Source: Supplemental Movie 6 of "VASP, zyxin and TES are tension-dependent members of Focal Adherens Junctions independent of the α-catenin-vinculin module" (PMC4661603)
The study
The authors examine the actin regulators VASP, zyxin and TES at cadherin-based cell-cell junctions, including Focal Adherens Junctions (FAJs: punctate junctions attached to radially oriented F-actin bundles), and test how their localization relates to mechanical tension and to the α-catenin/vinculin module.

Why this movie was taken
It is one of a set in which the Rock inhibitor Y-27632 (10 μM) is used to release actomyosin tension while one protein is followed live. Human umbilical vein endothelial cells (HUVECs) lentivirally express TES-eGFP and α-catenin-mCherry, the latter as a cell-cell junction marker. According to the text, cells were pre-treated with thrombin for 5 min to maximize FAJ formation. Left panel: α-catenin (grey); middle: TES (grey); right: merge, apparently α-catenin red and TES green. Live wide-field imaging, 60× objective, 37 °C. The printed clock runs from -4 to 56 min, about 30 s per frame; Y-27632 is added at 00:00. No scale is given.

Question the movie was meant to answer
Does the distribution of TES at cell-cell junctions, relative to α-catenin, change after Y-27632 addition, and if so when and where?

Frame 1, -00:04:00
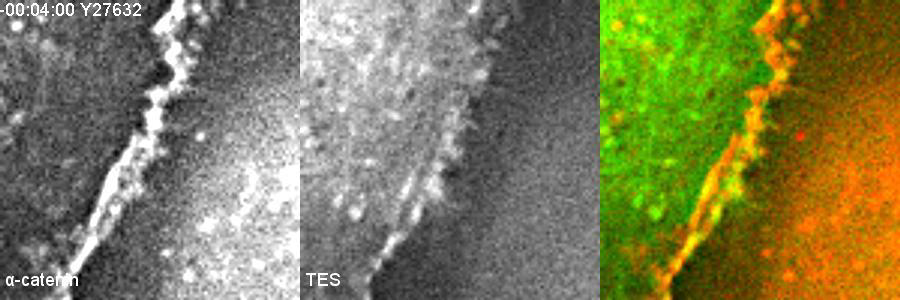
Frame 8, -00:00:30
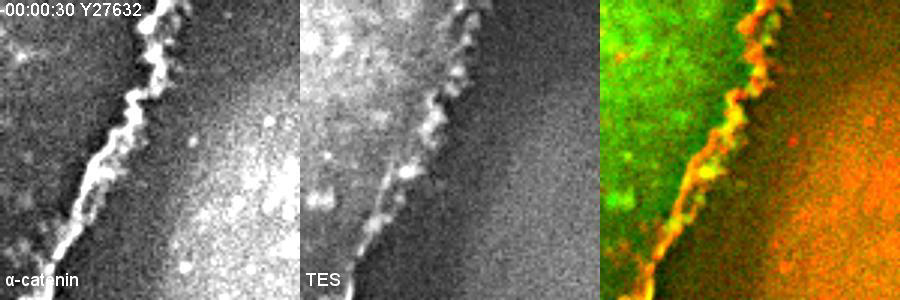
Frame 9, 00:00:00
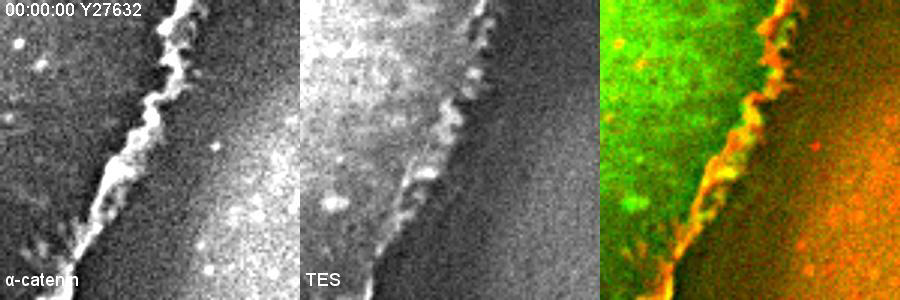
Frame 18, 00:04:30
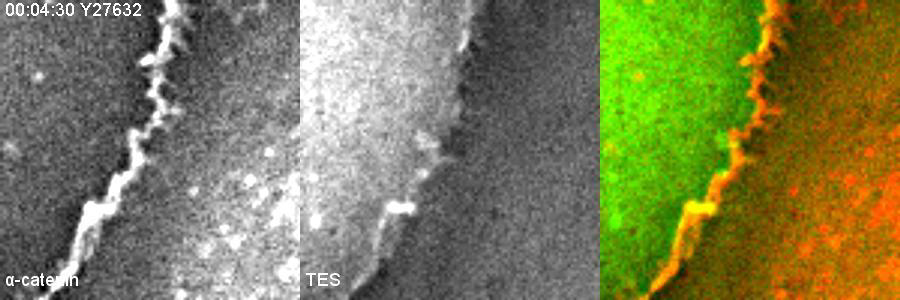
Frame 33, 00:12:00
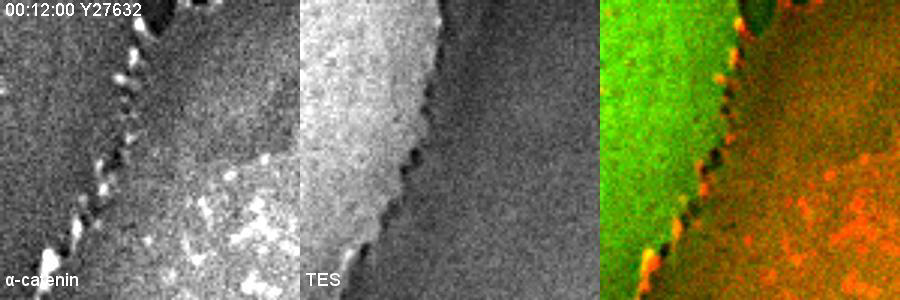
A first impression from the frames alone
TES leaves the junction in steps, site by site, while α-catenin still marks contact. Seen: upper TES clusters fade between about 2:00 and 4:00, the middle cluster soon after, and the spur's bar by about 9:30. α-Catenin is still continuous at 4:30 and persists as puncta at 9:30. At 2:30 to 4:30 the middle cluster and spur stand out more sharply while the upper sites empty. Known: Y-27632 lowers Rock-driven myosin activity. Inference: each adhesion may have its own tension or actin threshold for holding TES, or load may pass briefly to the remaining sites. A uniform off-rate from unequal starting amounts could also give staggered disappearance.

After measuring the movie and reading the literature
TES leaves junction spots at different times
When a drug switches off contractile pull, the protein TES disappears from spots along one cell-cell border at different moments over about eight minutes rather than everywhere together, while the junction protein α-catenin is still present; why is untested.

The cause cannot be tested here: there is no vehicle control, no actin or tension channel, and no second movie of TES under this drug. What can be said concerns one border.

On it, TES leaves site by site. After the Rock inhibitor, the upper two clusters halve at about 1.3-2.3 min (their mutual order is not resolved), the next at 3, the middle cluster at 4.3 and the spur's bar at roughly 7.5-8. The spur's loop limb does not fade by 9 min, so loss is incomplete in the stated window. Raw brightness falls too, and α-catenin holds while TES drops at the third and middle sites.

Separate onsets are needed. For the four sites that can be fitted, a shared time course loses to separate onsets with a common later rate under all three background settings, and separate rates without a delay lose as well. Two clusters start equally bright (132 and 131), yet at 2:00 one is at 78 and the other at 119. The first reader's dull rival, one off-rate from unequal amounts, therefore fails for these four. It is not excluded for the bar, which is clipped in the display. An automatic detector recovered similar times but could score only 6 of 14 sites.

The proposed passing of load to surviving sites is not supported: the middle cluster gains at most about 13%, less than the neighbouring cytoplasm.

I had thought whole regions of the cell might relax in order. A tile-by-tile test came out against this: TES texture in the left cell falls by 2-3 min at most heights, even beside the persisting bar. One non-junctional focus lasting to about 6 min is all that remains for it. I now favour slackening local to each site, at about 45%, with a threshold private to each adhesion at about 30%.

Elsewhere the support is thin. Vinculin sites differ in timing, ten early and four late among 14 scored of 22, but only 4 of 22 clearly need a delay. VASP and zyxin movies are spoiled by a jump and by ruffles. No other movie shows directional order. With thrombin alone, TES accumulates.

The source paper reports rapid loss within 10 min and averages over junction masks; its mean TES curve bottoms out about 4 min after the drug. The nearest paper I opened, PMC5795008, shows varied responses of single focal adhesions to the same drug. What is left is the same kind of heterogeneity for TES at one cell-cell border: real, modest, and a caution about averaged decay curves.

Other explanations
1. Site-intrinsic threshold (composition, age or tension at the site): about 30%; cannot be separated from local slackening here.
2. One off-rate from unequal amounts: about 10%. A clipped exponential fits U3 as well as a sigmoid (970 v 1040), but needs a hidden amplitude of 480, whereas U3 is essentially unclipped after the drug (0-3% of pixels). For the partly clipped middle site it fits worse (1306 v 417). Not excluded for the bar.
3. Load passed to remaining sites: about 3%. Middle mean rises at most 72→81 after the drug, less than nearby cytoplasm in proportion (165→202); bar 75 before, 52-70 after.
4. Focus, bleaching, display scaling: about 5%. Bar and α-catenin stay sharp while upper sites empty; right-cell background 93→90.
5. Border straightening and rearrangement: about 7%. Could contribute to the bar, which merges with the loop after 7 min; α-catenin holds at U3 and middle.

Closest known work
PMC5795008 (opened, passages), nearest: single focal adhesions respond heterogeneously to Y-27632 (zyxin, vinculin, FAK, paxillin), partly by location, size and content. Same: drug and adhesion-to-adhesion differences. Different: cell-matrix adhesions, response extent, no TES.
PMC3767655 (opened, passages): lifespans of individual focal adhesions under Y-27632; zyxin and VASP leave first (tau 7-8 min), individual profiles fitted as single exponentials. Different: HeLa, no TES, no cell-cell junctions.
PMC4661603 (source, opened): same movie, averaged.
PMC6639384, PMC8112686, PMC3749209: seen as search abstracts only.
Left as new: staggered TES onset among sites of one endothelial cell-cell border.

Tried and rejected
Regional relaxation of the left cell: tile texture shows no order; the coarse boxes that first suggested it had clipped pixels, a decline already under way before the drug (upper 13.9→12.2 by -1:30), and a lower value dominated by one focus. Switch-like loss as a general rule: 4 of 22 vinculin sites. Starting amount as predictor: TES rho 0.14, p 0.79, n 6; vinculin rho -0.31, p 0.28, n 14, low power. Spatial order in vinculin: rho 0.07 and 0.09. Unrestricted blob search in TES: mostly failed fits on noise. Kymograph: orientation only. VASP tracking across the drug-addition jump gave spurious 0.3 min; starting after it, 0.5-3.1 min. Zyxin 0.8-6.4 min, contaminated by ruffles. Per-site TES/α-catenin ratio not used because α-catenin is clipped. Vehicle, actin and tension tests cannot be run.

